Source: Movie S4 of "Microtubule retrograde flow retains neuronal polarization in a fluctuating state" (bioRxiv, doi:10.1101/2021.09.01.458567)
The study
The authors culture hippocampal neurons from embryonic mice, label small patches of microtubules in the neurites with a laser, and follow the patches by live imaging before and after an axon forms.

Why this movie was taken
It repeats the patch-labelling experiment in neurons grown in a 3D collagen matrix instead of on a flat coated dish. The neuron is of the axon-bearing group, after one day in culture, with no drug treatment described. It expresses tubulin (TUBB2a) fused to mEos3.2, which changes from green to red fluorescence when hit by 405 nm light. Left panel: not photoconverted tubulin. Right panel: photoconverted tubulin. Both are shown in greyscale as maximum projections of z-stacks. White arrows mark the photoconverted sites, in a minor neurite and in the axon; no label in the frames shown says which is which. A white circle marks photoconversion at 0:00 min; the clock starts at -02:00 min. Images were taken every 2 min for 10 min after photoconversion. Scale bar probably 20 µm (value given for overview images in the matching figure).

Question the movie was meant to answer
In a 3D matrix, what happens over time to the labelled patches in a minor neurite and in the axon?

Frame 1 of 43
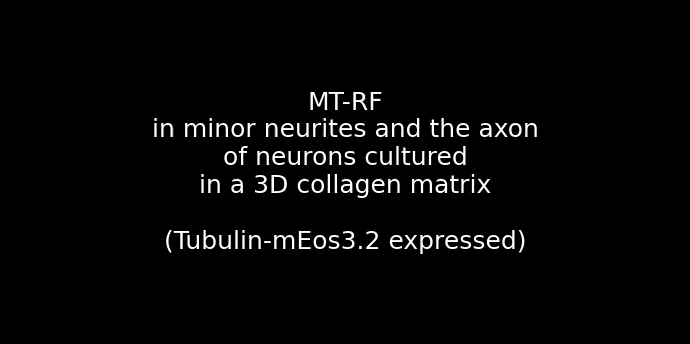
A young hippocampal neuron polarizes by turning one of several similar neurites into a fast-growing axon, while the others stay short as minor neurites. Microtubules, built from alpha/beta-tubulin dimers, support both kinds of process and carry motor-driven cargo. In other work, axonal microtubules mostly point plus-end outward and become more stable, while individual polymers grow, shrink, or are slid by motors such as dynein and kinesins. The whole array may also move relative to the cell body or be held in place by crosslinkers and cortical anchors.

Here TUBB2a-mEos3.2 joins the neuron's tubulin pool, so a 405 nm pulse can mark one stretch of the array. A patch that travels intact would report bulk microtubule movement; one that fades or spreads in place would point to subunit turnover, diffusion of free tubulin, or sliding of individual polymers in both directions. Collagen tests whether the behaviour depends on a flat, adhesive surface, since a 3D matrix changes adhesion and neurite mechanics.

No neuron is visible yet: the title card only names the comparison, minor neurites against the axon, and "MT-RF", probably microtubule retrograde flow, meaning movement toward the cell body. The state of the microtubules is therefore still unknown.

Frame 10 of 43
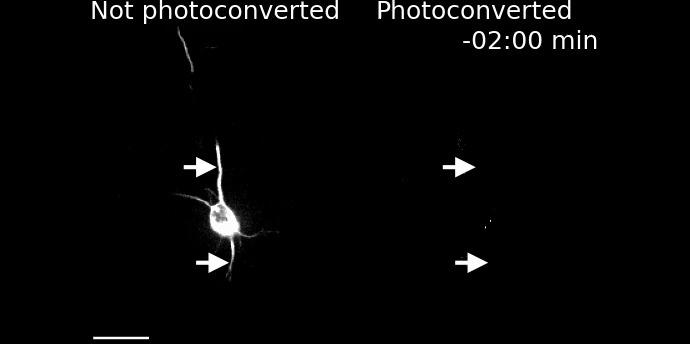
The neuron has already polarized inside the collagen. One thick, tubulin-rich process leaves one end of the cell body, and a shorter one, roughly 15 µm if the scale bar is 20 µm, leaves the opposite end and frays into a small tip. A few much thinner neurites extend from the sides. The thick process is probably the axon: it drops out of view after about 20 µm, but a segment farther out lies roughly along its course. The missing stretch probably runs outside the imaged z-range, though that segment could belong to another cell. The opposite process would then be the targeted minor neurite.

TUBB2a-mEos3.2 fills the cytoplasm and both targeted processes but is weaker in one region of the soma, probably the nucleus. The signal combines polymer and free dimers, so brightness alone does not measure microtubule number. Before the pulse, almost no converted tubulin is detectable at either site, so later patches can be attributed to the laser. Microtubule movement cannot be judged yet.

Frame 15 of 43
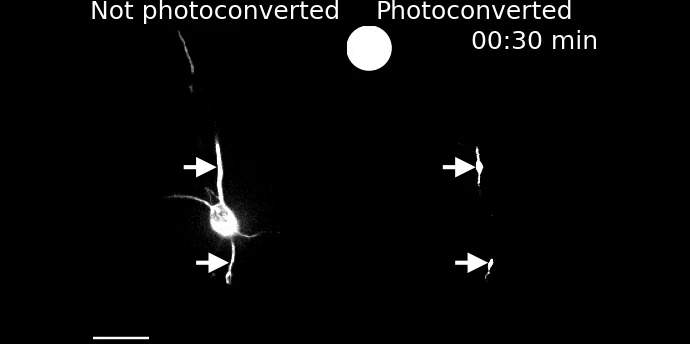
Both processes now carry a marked stretch of tubulin. The pulse converted TUBB2a-mEos3.2 in place, leaving one intense patch about 4-5 µm long at each arrow, roughly 9 µm from the soma in the minor neurite and 12 µm in the presumed axon. Each core probably contains tubulin held in microtubules, and its position is the reference for later movement.

In the presumed axon, weaker converted signal already extends several micrometres both toward and away from the soma. Within 30 s, free dimers could diffuse that far, whereas microtubule transport at typical speeds probably could not; stray 405 nm light could also contribute. In the minor neurite the faint tail runs mainly toward the tip, but one time point cannot show directed flow.

Unconverted tubulin remains along both processes, so conversion was incomplete or unconverted dimers have mixed back in. The minor neurite's tip, already split around a small gap before the pulse, now looks fuller and reaches about 2 µm farther. The unconverted signal brightened across the soma and the axon as well, so part of that filling-in is probably an imaging effect rather than tubulin entering the tip.

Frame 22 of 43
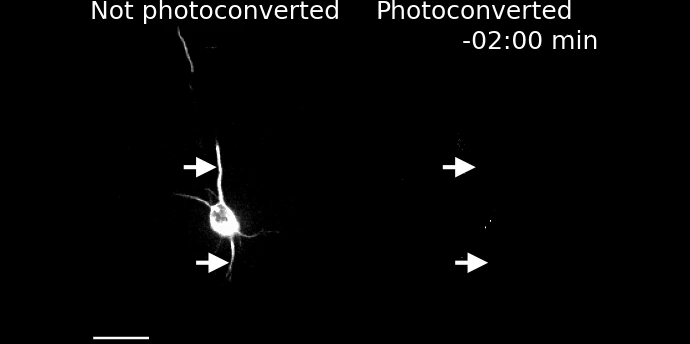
The minor neurite carries its marked microtubules back toward the cell body, while those in the presumed axon move less than half as fast. From 00:30 to 10:30 the minor neurite's patch shrinks to a spot about 1 µm long, so its motion is clearest from 02:30: it then travels about 4 µm somaward in 8 min, near 0.5 µm/min if the bar is 20 µm. It ends wholly on the somaward side of the stretch first marked, so fading in place cannot explain it. From 02:30 to 08:30 the neurite's visible tip holds roughly its place while the patch moves about 3.4 µm, so the array is probably flowing inside the shaft rather than being dragged by retraction. The tip shortens only at the start and end of this period.

The axonal patch creeps about 2 µm the same way over 10 min, near 0.2 µm/min, with front and rear edges shifting together. The soma moves 0.5 µm or less and the axon's bend shifts by about as much, so some of this small advance may be shape change. Stronger anchoring or weaker motor drive could slow the axonal array. Other work also finds retrograde flow strongly dampened in axons [PMC9635826].

The axon's converted tails largely vanish by 02:30, as expected if free dimers disperse. The displayed converted signal falls to about 40% in the axon and 10% in the minor neurite, perhaps through faster subunit loss in the latter, although a dim patch also drops below the display range sooner. Small converted specks appear over the soma, most at 06:30-08:30; they could be arriving dimers, but similar specks preceded the pulse. The clock then returns to -02:00 because the movie replays, so the patches' disappearance there is not depolymerization.

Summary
A polarizing hippocampal neuron fills its axon and minor neurites with microtubules that exchange subunits with free tubulin and can also move as an array. In this neuron, polarity was already established in collagen at -02:00: a thick, tubulin-rich process, probably the axon, a short minor neurite at the opposite pole and thinner side neurites. Almost no converted TUBB2a-mEos3.2 was present.

By 00:30 the pulse had marked one compact patch in each targeted process, flanked by weaker converted tubulin that had largely gone by 02:30. Over the next 10 min the minor neurite's patch shrank to a small spot and travelled to the soma side of its starting stretch, while the axonal patch stayed compact and crept only about 2 µm the same way. The soma stayed almost still. The minor neurite's shaft lost unconverted signal and its visible tip shortened at 00:30-02:30 and again at the end, whereas one side neurite extended or moved into view.

The clock then returns to -02:00 and the same sequence replays.

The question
In this neuron in 3D collagen, labelled microtubules in the minor neurite move toward the soma, and those in the presumed axon move the same way but more slowly. From 02:30 to 10:30 the minor patch covers about 4 µm (0.5 µm/min) and the axonal patch about 2 µm (0.2 µm/min), if the bar is 20 µm. Soma drift of 0.5 µm or less cannot explain the minor patch, and most of its travel occurs while the neurite tip holds roughly its place. A flat-culture movie from the same study (Movie S3) shows the same contrast, with the minor patch moving about 4 µm in 8 min and the axonal patch less than 1 µm. Other work reports flow strongly dampened in axons but retained in dendrites [PMC9635826].

This supports retrograde flow that is slowed, not clearly stopped, in the axon, without needing a flat surface. It is one neuron, the axon is identified only by its shape, and projection hides movement along z, which could underestimate either speed. The movie does not show what drives or restrains the flow.

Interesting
1. The axonal array creeps somaward instead of standing still. Both patch edges shift by about 2 µm, so spreading alone does not explain it, but a bend in the axon also shifts by about 0.5 µm. Confidence in some movement is moderate. Track two patches in one axon against a membrane marker in 3D.

2. The minor neurite keeps about a tenth of its displayed converted signal and the axon about two fifths. Microtubules may exchange subunits faster in the minor neurite, but clipped display, a smaller starting patch and movement out of the imaged depth could contribute. Confidence is low. Compare unclipped z-stack sums with and without low-dose taxol.

3. Flow and tip position are partly uncoupled: from 02:30 to 08:30 the patch moves about 3.4 µm while the visible tip stays near the same place. Assembly at the tip may replace the array carried inward. Confidence in the uncoupling is moderate; the replacement is a guess. Image EB3 comets together with a converted patch and a membrane marker.

